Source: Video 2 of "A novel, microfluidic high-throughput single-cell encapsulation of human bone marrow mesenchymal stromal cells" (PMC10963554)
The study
The authors use a microfluidic chip to coat single human bone marrow mesenchymal stromal cells (MSCs) with alginate, without calcium crosslinking or oil, and test how the coated cells behave in culture.

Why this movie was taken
It is a lab model of coated MSCs meeting inflammatory cells after transplantation. MSCs coated with 2% w/v alginate (1 × 10^5 cells/ml) share a tissue culture plastic well with cells of the human U937 monocyte/macrophage line. U937 cells were seeded at 2 × 10^5 to 5 × 10^5 per ml; the density in this movie is not stated. It is one panel of label-free, greyscale time-lapse light microscopy, with no fluorescent marker; no label in the first or last frame tells the two cell types apart. The printed clock runs from 0 to 2 days 0 h 15 min; distinct images are about 15 min apart (worked out from the clock and image count), and many frames are repeats. Scale bar 200 µm.

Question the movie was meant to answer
What happens to the coated MSCs and their capsules, and to the U937 cells around them, over two days together?

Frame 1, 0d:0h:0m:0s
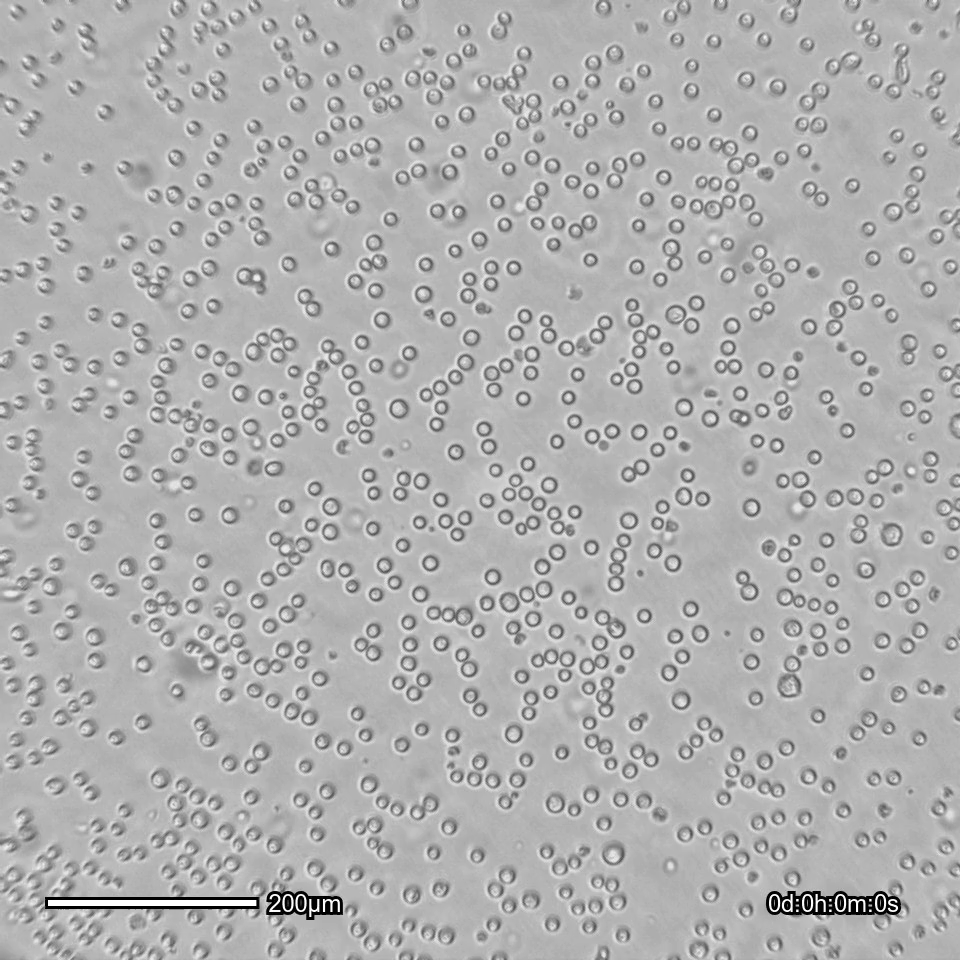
Two human cell types share this well. Bone marrow MSCs normally grip plastic through integrins bound to adsorbed proteins, then flatten into spindle shapes. Here each should wear a thin alginate coat, a polysaccharide with no integrin-binding sites of its own, so the coat could delay gripping while also screening the cell from its neighbours. U937 cells are monocyte-like, normally grow in suspension as round cells and divide about every one to two days; when differentiated, they can become adherent and phagocytic. The experiment asks whether the coat lasts, whether the MSCs escape it and spread, and whether U937 cells gather on, attack or ignore them.

At the start, the cells have settled but hardly any have spread: nearly all are round, bright-centred and separate or in short chains, with no widespread clustering around particular cells. Most are about 12–15 µm across, fitting U937 cells, which are probably the majority. Scattered larger, sometimes granular cells of about 20 µm are candidate MSCs, though large U937 cells could look similar. No distinct capsule is visible, as expected if thin, hydrated alginate nearly matches the medium's refractive index, so its absence cannot be inferred. A minority of small, dark, grainy bodies are probably dead or dying cells.

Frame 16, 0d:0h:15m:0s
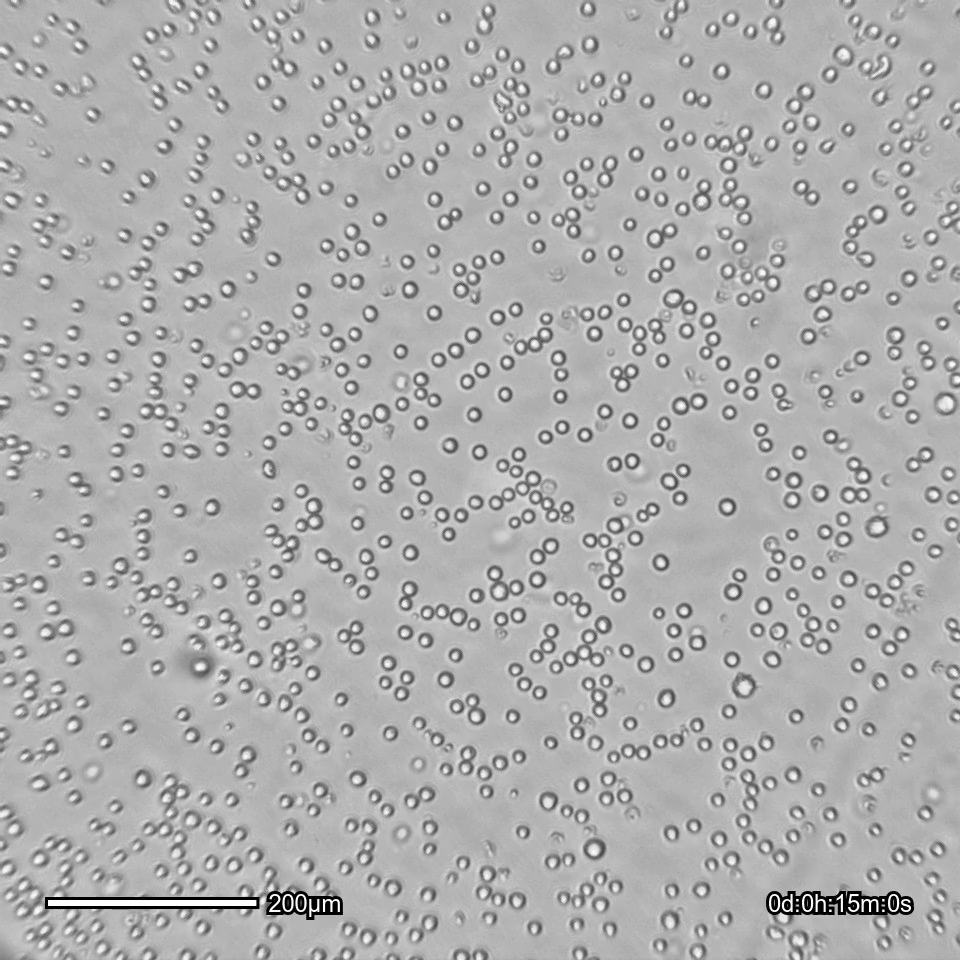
The cells are still loose on the plastic: over these 15 minutes most are carried sideways together, typically about 5–20 µm, and many keep their neighbours and short chains. Such shared motion fits weakly held cells in gently moving medium, perhaps with some stage shift, better than independent crawling. The chains are not fixed, though, as some partners separate and others meet. One large granular candidate MSC seems to have moved about 40 µm away from the cell it touched, so it was probably not anchored.

Nearly all cells remain round, with no obvious new spreading. Even uncoated MSCs may have barely begun to flatten this early, so this does not yet show that alginate is blocking integrins. U937 cells do not gather around the larger cells either. The brighter cell centres, and the small dark bodies' change to pale, crumpled forms, mostly follow a focus shift; those bodies still look like dead cells or remnants.

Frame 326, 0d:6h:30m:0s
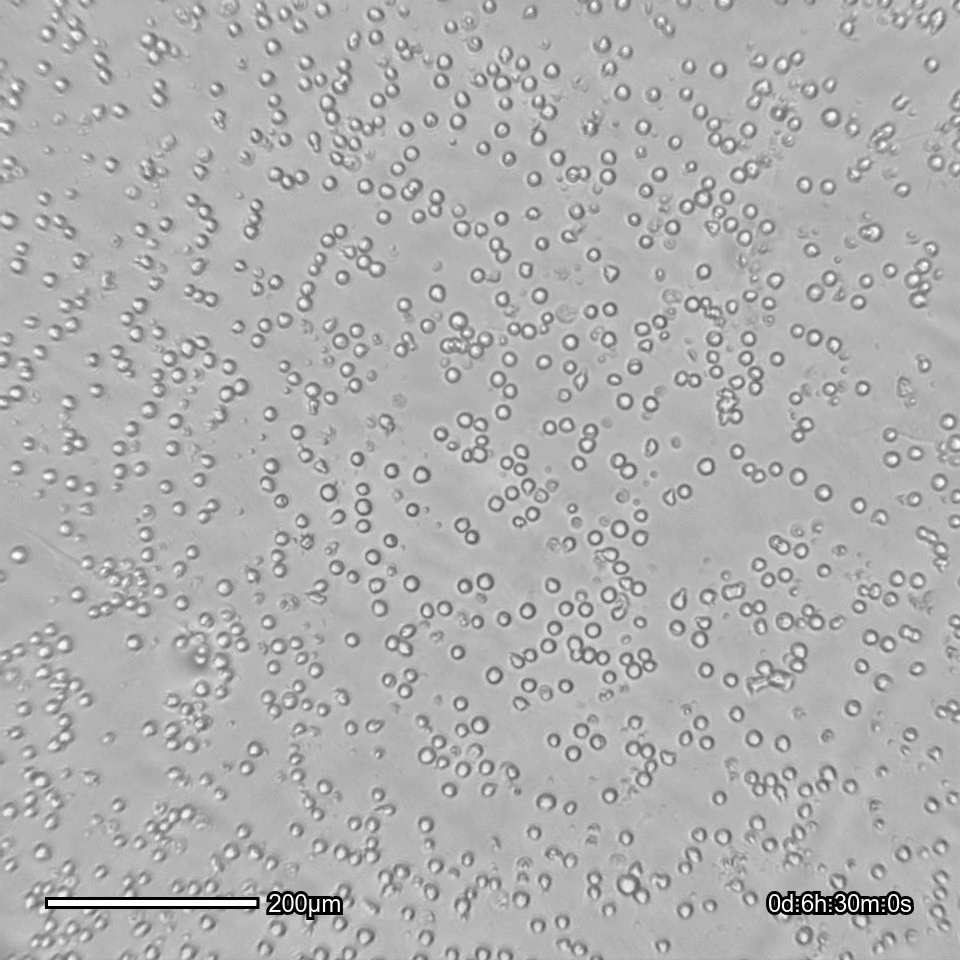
Some cells are now leaving the passive, round state. From about three hours, a growing minority become teardrop-shaped or pointed, which suggests that actin is pushing out one side. Most are U937-sized, so these are probably U937 cells polarising, although small MSCs starting to grip cannot be excluded. Most cells stay round.

Faint, thin processes about 50–80 µm long have appeared near the left and right edges, and fewer large, bright round cells remain in view. A few MSCs are probably flattening: in the study's other time-lapse, which shows no crowd of U937-like cells, spreading cells take on the same faint, spindle look within hours. Alginate would then not fully prevent gripping, through gaps or loss of coat or protein adsorbed to it. Large cells may also simply have drifted away, and the coat itself cannot be seen.

Small knots of cells form, including one beside the left-hand process. U937 cells may be sticking to an MSC there, but other knots disperse within an hour or two, so lasting attachment or attack is not shown. Small grainy bodies look more numerous, probably from some cell death.

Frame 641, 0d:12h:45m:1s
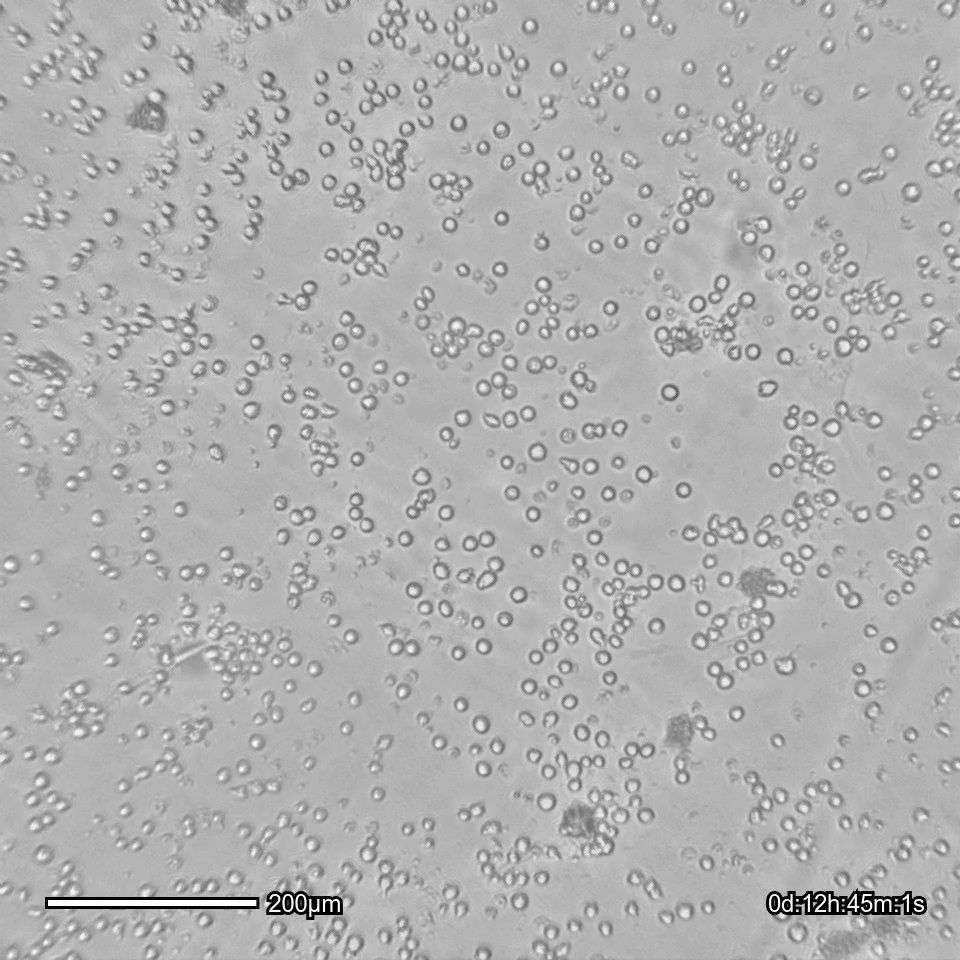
The U937-sized cells are shifting from an even scatter to local groups, though most stay round. Around the earlier left-hand knot and the defocused object just below it, a few neighbours become a loose crowd of several dozen by about 10.5 hours, and it is still there at 12.75 hours. Faint processes up to about 100 µm long lie near some groups, so nearly invisible flattened MSCs could be holding or drawing in cells, but cell-cell adhesion or drift could also do it.

From about 10 hours, dark, grainy bodies appear and keep enlarging, from roughly 15–20 µm to 30 µm or more across. Four that lie as much as 700 µm apart each double to triple in area in the two hours after 10.5 hours, whether round cells crowd them or barely touch them. Such even, parallel growth fits multiplying microbes better than chance gathering of dead cells. In liquid bacterial cultures, clumps enlarge by both division and collisions (PMC10382557), and here one body stays nearly in place while others move 20–45 µm in an hour. Debris gathered by motile cells or bound by alginate remains possible. Neither capsule breakdown nor phagocytosis can be seen.

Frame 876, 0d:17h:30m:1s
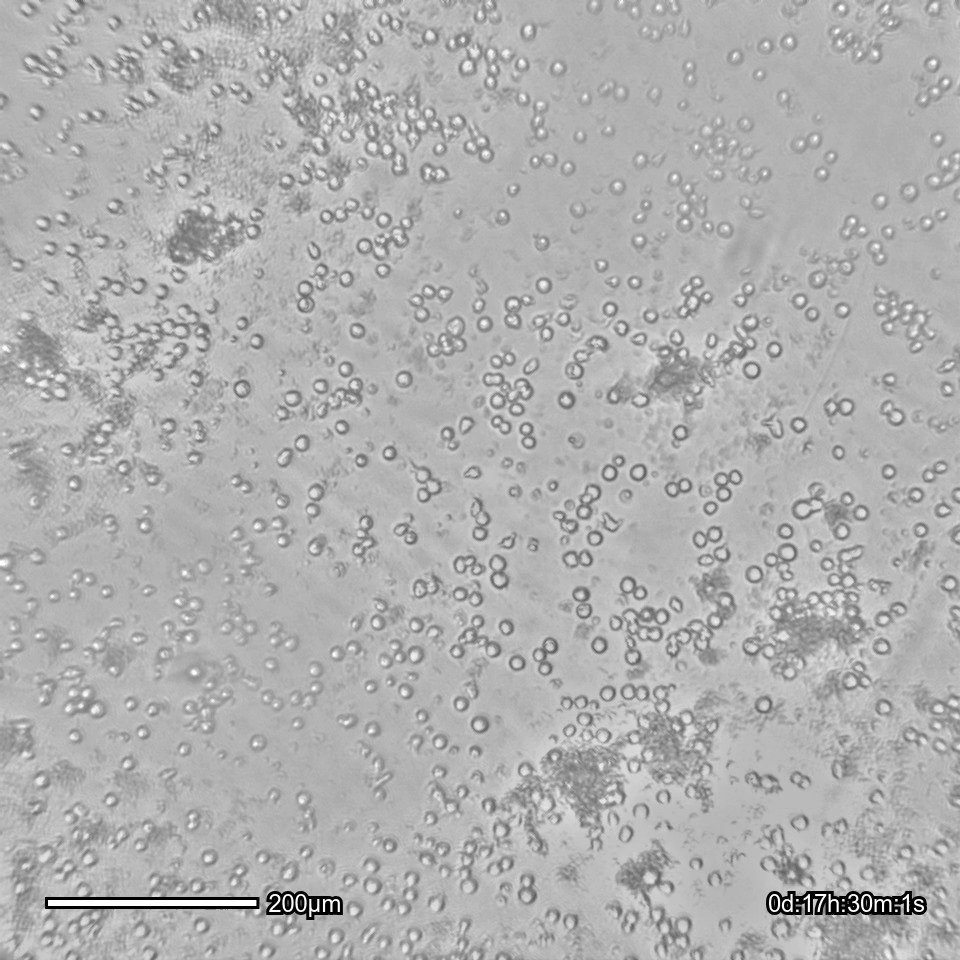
The dark bodies are expanding and surrounding themselves with fine grains, which fits microbes multiplying and spreading over the plastic. Until about 14 hours they are mostly compact. Grains then spread around them, especially in the upper left, and from about 15.75 hours their edges turn ragged. By 17.5 hours several are roughly 70–100 µm across and two neighbours nearly merge. Nearby round cells remain numerous, so their breakdown alone would hardly supply so much material. Single microbes cannot be identified, and debris bound by alginate or DNA remains possible.

Something that covers the plastic also begins to pull away. Between 15.25 and 15.5 hours a smooth patch about 100 µm wide opens beside the lower-right clumps and widens by 17.5 hours, leaving round cells and a few grains behind. Only sparse grains lay there beforehand, so the layer that left was probably more than grains, perhaps flattened MSCs. The study's other time-lapse develops a similar gap with no granular film.

U937-sized cells cluster around and over several clumps, but engulfment is not visible. The left-hand crowd has loosened, while a faint, long process persists at the right, possibly an MSC. Contamination would confound any reading of the MSC–U937 interaction.

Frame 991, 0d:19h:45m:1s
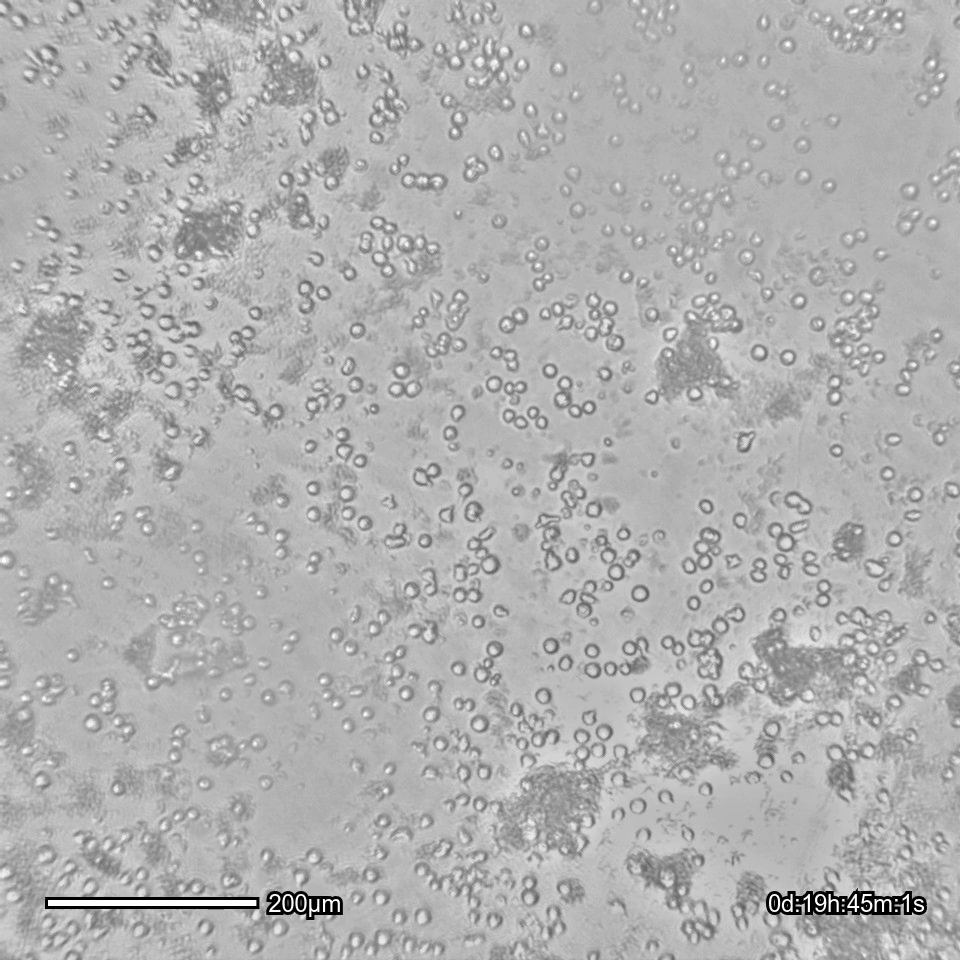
The granular material is spreading and also being gathered into compact masses. Fine grains now reach between the cells at the centre, as continued microbial growth would supply, while loose grains in the upper left collect into several dark clumps, mostly from about 18.5 hours. The clump right of centre and the large one to its lower right turn from frayed to dense and angular, with straight or inward-curved edges, while the largest clump grows little. Some of these edges face the widening smooth patch in the lower right, as expected if a cohesive layer is under tension and drawing back there. U937 cells, or MSCs hidden underneath, may be doing the pulling; gathering of debris or alginate could add to the clumps.

Round cells stay abundant and many sit on or beside clumps, though some clump edges lose their neighbours, so attachment is partly transient. At the defocused object on the left, a crowd re-forms beside a new dark patch, which hints at a persistent sticky site, perhaps an MSC. Neither engulfment nor capsule loss can be seen.

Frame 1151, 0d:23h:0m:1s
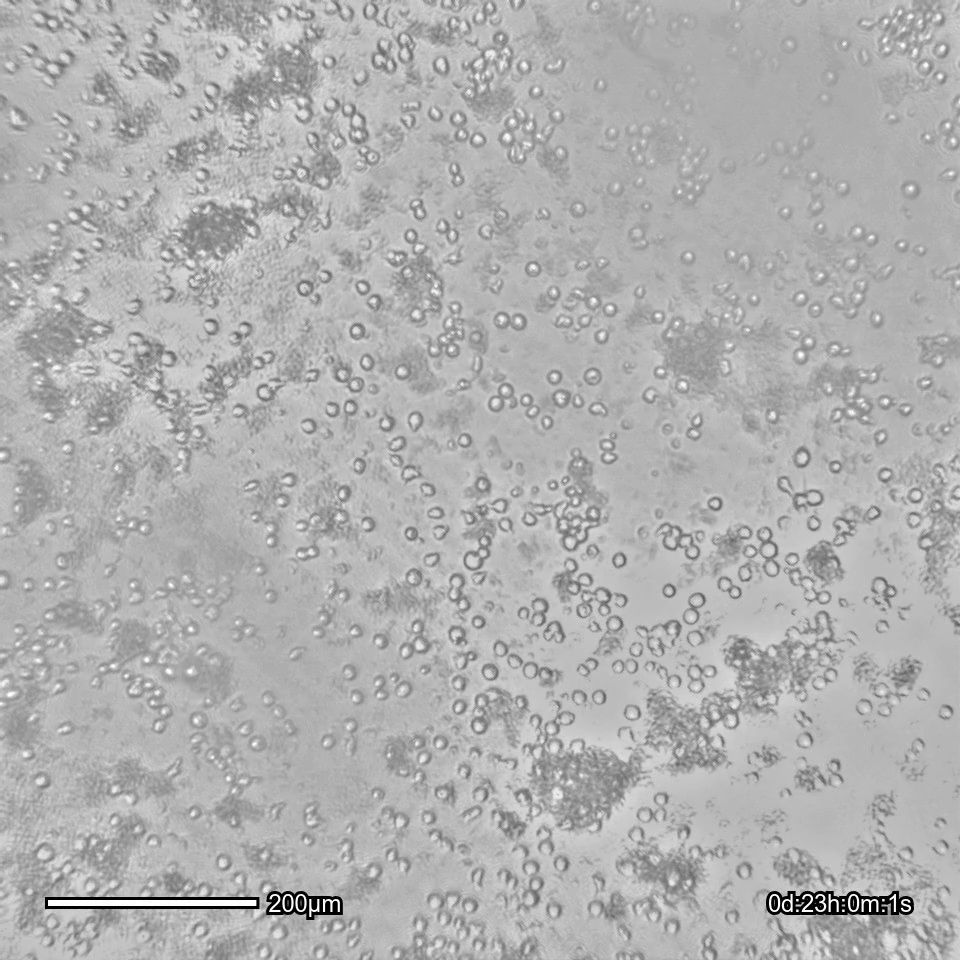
The layer over the plastic gives way again in the lower right. By 20 hours, and in a larger step between 20.5 and 20.75 hours, it withdraws from much of the surface around the three clumps there, and the smooth area reaches toward the right edge with round cells and sparse grains left behind. A change this fast is retraction or displacement, not clearance by phagocytes, and it fits tension in a cohesive sheet, though medium flow could contribute. The clumps deform in the same period: the large one frays and is compact again by about 21.25 hours, while the clump right of centre loses its triangular outline, partly through defocus.

Elsewhere grains keep spreading, and in the upper left two dark clumps draw together into one broader mass. Many grains at clump edges and on open plastic look short and elongated. Such similar shapes favour microbes, such as rods or short chains, over irregular debris, but identity and division are unresolved.

U937-sized cells remain numerous and mostly round, some teardrop-shaped. They line several clumps and string between two in the lower right, suggesting adhesion without visible clearance. The left-hand crowd loosens again. Neither spreading MSCs nor their coats can be followed here.

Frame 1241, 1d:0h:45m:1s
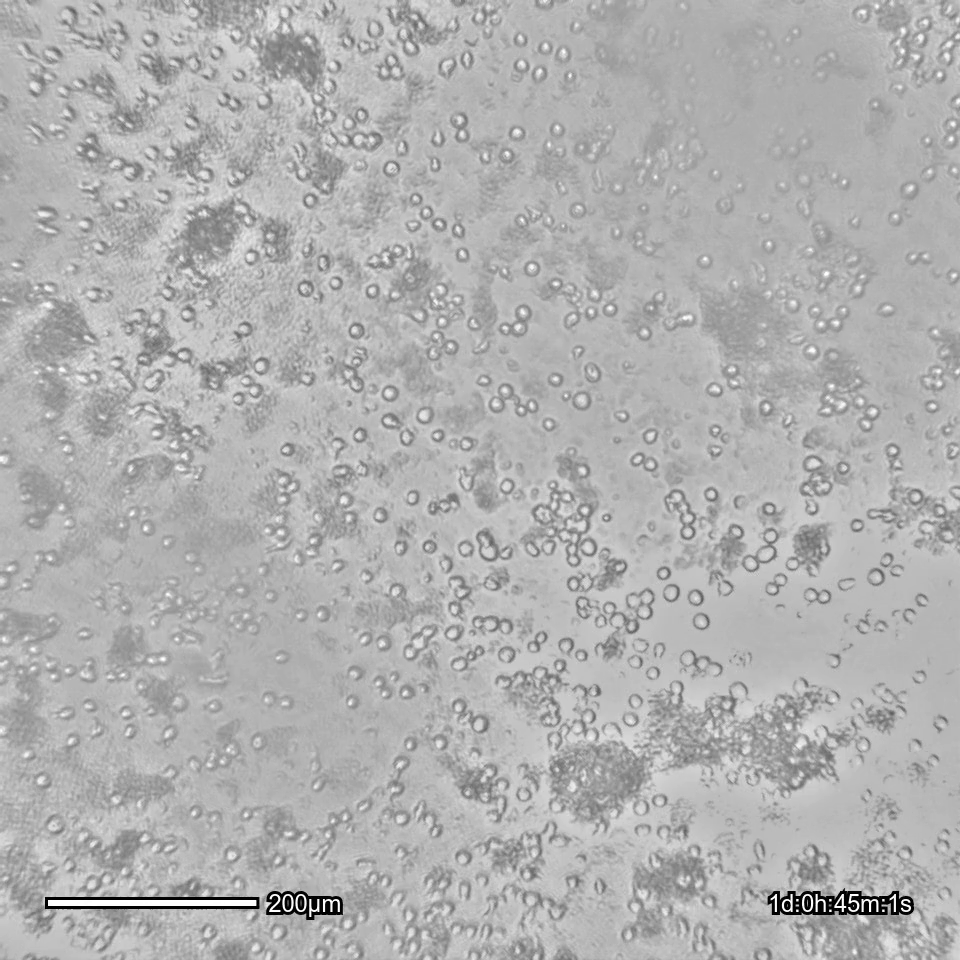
The granular material is still being brought together, now by whole clumps moving as well as by gathering loose grains. Between 23.5 and 23.75 hours the far clump of the lower-right chain shifts roughly 60–70 µm toward a line level with its neighbours and takes in nearby fragments. By 24.75 hours it and the middle clump form one continuous mass, bridged to the large clump, which has rounded up without obvious growth. In the upper left, two lobes also condense into one. Moving as a unit means the grains are bound to one another, probably by a sticky matrix such as microbial slime, DNA or shed alginate. Medium flow or pulling by attached cells could supply the force, so the enlarged mass is not evidence of multiplication.

U937-sized cells line these masses and some appear embedded, but many remain free, round and intact. This fits sticking or entrapment, with no visible clearance; the MSCs and their coats remain unidentifiable.

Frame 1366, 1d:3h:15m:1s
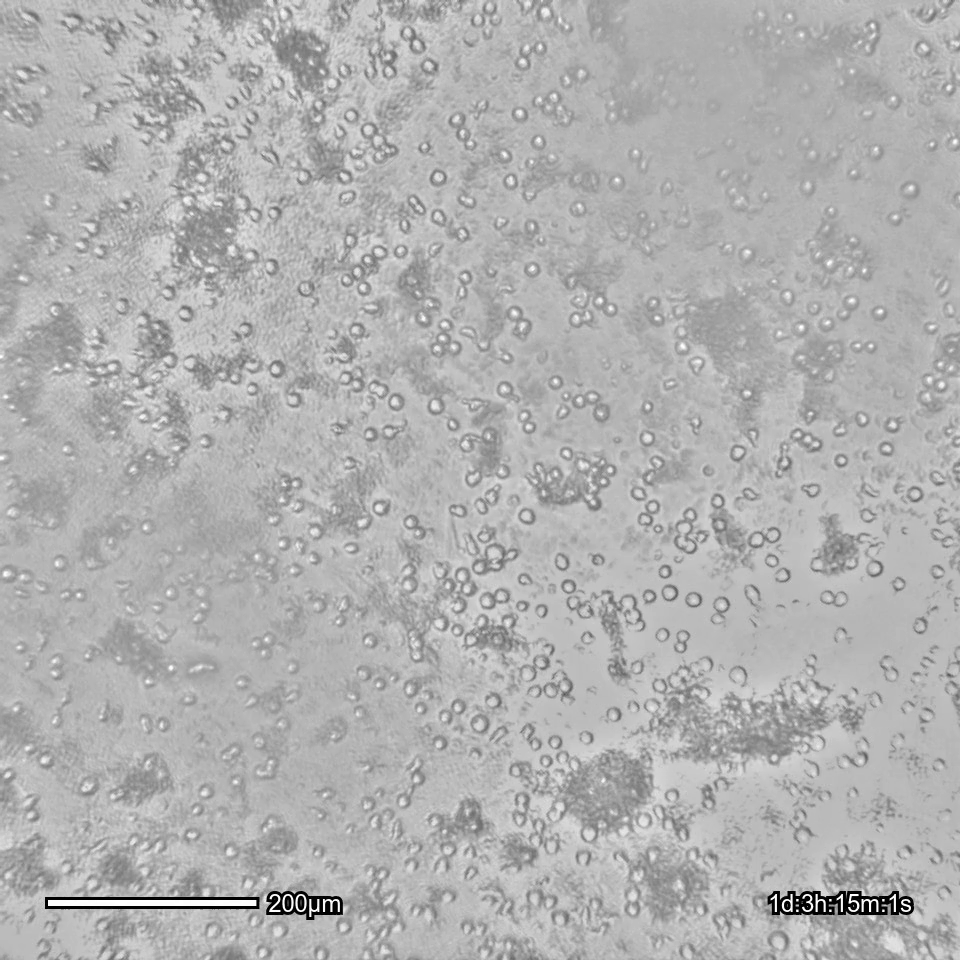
The largest granular masses change shape more than size, while the fine grain lawn between the cells keeps thickening, especially toward the centre. That pairing suggests that growth continues in the film as existing clumps are pulled about. In the lower right, the two joined clumps condense by about 25.5 hours into one bar, still roughly 180 µm long. Its broad bridge to the large rounded clump then gives way by 26 hours, leaving a sparse thread of grains across the gap, as expected of a sticky, stretchable matrix (slime, DNA or shed alginate) under pull.

Elsewhere, two small clumps link by 26 hours into a narrow strand that lasts. Near the centre, a dark elongated body meets a loose group of U937-sized cells, and by 27.25 hours they form a compact clump with round cells along its rim. This suggests motile cells help gather material, though drift could deliver it. The upper-left mass loosens meanwhile, so gathering is not uniform.

Most U937-sized cells remain round and intact, with no visible clearance; neither MSCs nor coats can be identified.

